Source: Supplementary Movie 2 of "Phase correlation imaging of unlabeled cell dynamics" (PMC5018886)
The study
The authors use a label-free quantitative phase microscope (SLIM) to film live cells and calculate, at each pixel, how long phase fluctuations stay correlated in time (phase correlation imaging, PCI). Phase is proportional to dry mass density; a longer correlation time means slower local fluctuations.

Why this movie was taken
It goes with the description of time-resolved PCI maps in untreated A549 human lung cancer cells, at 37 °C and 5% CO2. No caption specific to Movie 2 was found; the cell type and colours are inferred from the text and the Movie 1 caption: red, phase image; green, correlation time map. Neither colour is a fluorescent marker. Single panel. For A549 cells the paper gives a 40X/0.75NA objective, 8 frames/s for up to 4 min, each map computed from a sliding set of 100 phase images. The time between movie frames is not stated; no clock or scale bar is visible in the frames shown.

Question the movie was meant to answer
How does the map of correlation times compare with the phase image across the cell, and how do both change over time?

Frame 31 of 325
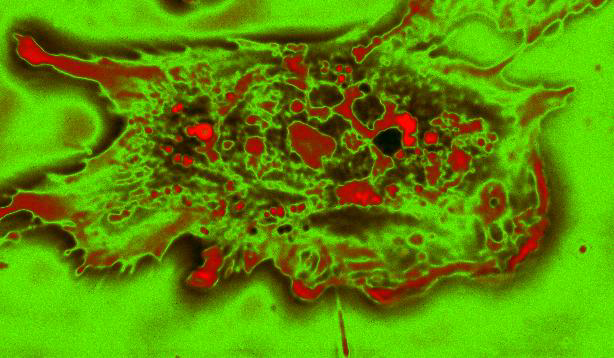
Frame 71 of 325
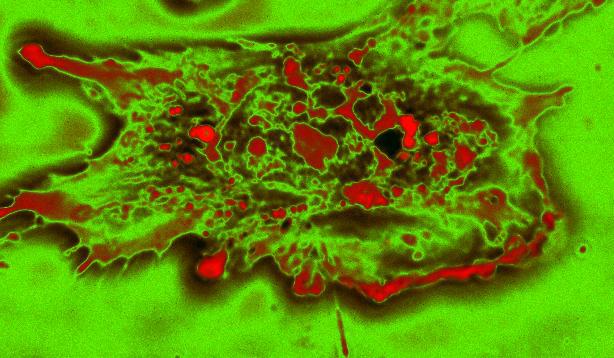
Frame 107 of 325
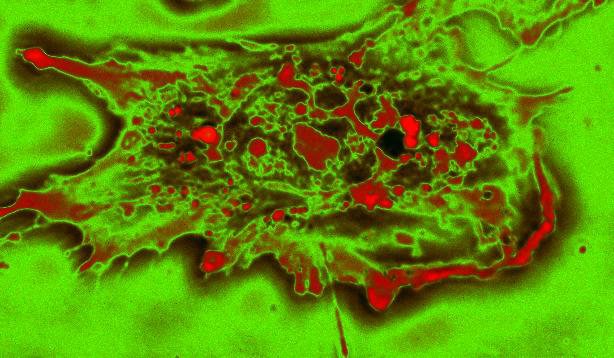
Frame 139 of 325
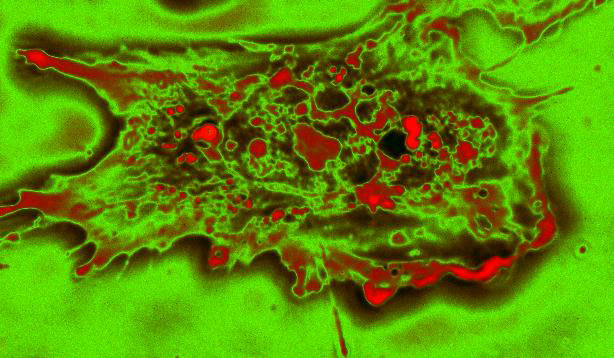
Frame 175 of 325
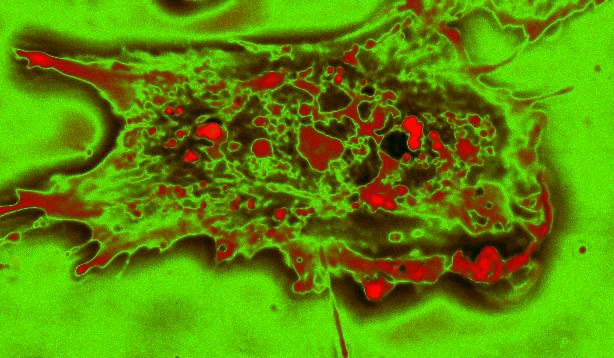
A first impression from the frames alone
Protrusion sites may travel along the margin as a repeated lateral sequence. The notes describe a local sheet-then-fold cycle, but new sheets also seem to appear in an ordered sequence. They form at the lower edge (about 10-28), the corner (about 56-71) and outside the far margin (about 102-107), then again at the lower edge (about 121-139), beyond the corner (about 158-187) and outside the far margin (about 204-223). After that they form at the corner head (about 269) and on the far margin toward the neighbour (about 278-308). Laterally travelling waves of actin and Rac/PI3K activity are known in other spreading and migrating cells. Here a wave is only an inference: there are about two and a half passes, and the samples are sparse enough for the order to be chance.

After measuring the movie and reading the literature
Cell-edge bulges creep sideways, in both directions
Bulges at the edge of a lung cancer cell appear to creep sideways along the margin, four one way and two the other way out of eight, so they do not form a strict one-way sequence, though a lean in one direction is not ruled out.

What could not be shown comes first. No test here separates true sideways travel from neighbouring stretches of margin acting together, other than the slopes of hand-windowed bands and direct viewing. One test went against reverse travel: in signed edge velocity the forward correlation exceeds shuffled timing, the reverse does not (p=0.19). Nothing images actin or Rac, so cause is untested.

The question was whether new sheets along one A549 margin appear in repeated order: lower edge, corner, far margin. Most of the sheets are visible. Substrate debris is fixed to about 1 px and only frame 188 is faulty, so drift and splicing do not create them.

I unwrapped the margin into arc length against time. Of eight bands, four run forward, two in reverse, two have no direction. The corner sheet of frames 40-82, which the proposed sequence places in its first forward pass, starts on the far-margin side and extends back toward the lower edge (-0.37 frames/px, r -0.98). Later a bulge leaves the lower edge near frame 120 and reaches the corner by about 220, while a far-margin sheet approaches it over 180-225. These reversals rule out a strict one-way sequence in this cell. A forward lean remains possible: edge velocity is biased forward (p=0.007), mostly in frames 110-240, the bias is opposite after 240, rim phase shows none (p=0.44), and neighbour lags are 14 to 13.

The band slopes depend partly on the edge detector: with a less sensitive one the signs agree, but the intervals of four of the five main bands include zero.

In Movie 1, one fold in one other A549 cell travels along the margin for about 115 frames (r -0.97). Two other bands there are not significant, and the whole-movie test is spoiled by a jump near frame 206.

The best reading is locally started protrusions that spread sideways in either direction, about 75% likely. Passive sliding of the heavy corner fold may contribute.

The parts of the source paper I read do not describe this. Fig. 3 and Fig. S1 appear to use this cell for diffusion and overlay maps, and ruffling is discussed for glial cells. The kind is known: PMC3914813 summarises bulges travelling laterally in different directions in a variety of cell types, and PMC3305346 shows tilted protrusion streaks in Dictyostelium. What is left is a small, label-free example in A549. The apparent meeting of two bands is a single case and may not be an extinction.

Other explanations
1. Strict repeated one-way wave (first reader), about 5%. FOR: forward bias in edge velocity (p=0.007 signed, p<0.004 positive); 4 of 6 directed bands forward. AGAINST: R1 and R2 run backwards inside the claimed passes; lags 14 to 13; bias reverses after frame 240. A lean toward forward without a strict sequence remains possible and is included in the best explanation.
2. Independent or extended simultaneous onsets that only look sloped, about 10%. FOR: 2 of 8 bands undirected; correlation peaks at the smallest shift; E2 intervals include zero. AGAINST: r up to -0.98 over 85 px in E3, direct views in checks, Movie 1 band.
3. Passive sideways slide of heavy folds or local cell shape change, about 8%. FOR: the thick corner fold of 140-290 accompanies F2. AGAINST: thin sheets lead it; R1 has no thick leading fold. Not fully separable.
4. Artefact, about 2%: drift and splice checked; halo can hide thin sheets, so events may be missed or their onset shifted.

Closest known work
Nearest opened: PMC3914813, Formation of Transient Lamellipodia (passages). It cites lateral waves round spreading cells (Doebereiner 2006) and Machacek and Danuser's V-state, 'random bulges splitting and traveling along the leading edge of a lamellipodium laterally in different directions', in a variety of cell types. Same: bulges travelling either way without fixed order. Differs: A549, label-free phase, thick folds. What is left as new: only the cell type and imaging mode, from one margin plus one band in a second cell. The two primary papers were not opened.
PMC3305346 (passages): tilted protrusion streaks in boundary kymographs of Dictyostelium; same signature, different cell with front-to-back curvature waves.
PMC7380942 (opened, no passage found on lateral or colliding waves).
PMC6413885 (not opened; abstract): cortical waves of protrusion regulators.
PMC3542403 (not in the open collection).
Two searches naming A549 returned no lateral-wave paper.

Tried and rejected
Positive-phase threshold edge lost thin sheets in the halo. Strict gradient edge missed corner sheets; kept as the weaker check E2, where most band intervals include zero. A PCA fit of the merged 134-234 band mixed two limbs. The shuffle test was first read as proof of travel; its peaks at the smallest lag mean it shows only coordination. The Movie 1 global test is spoiled by a jump near frame 206. Movie 1 bands B and C are not significant. Head-on extinction was not tested. No physical speed, because the frame interval is unknown.

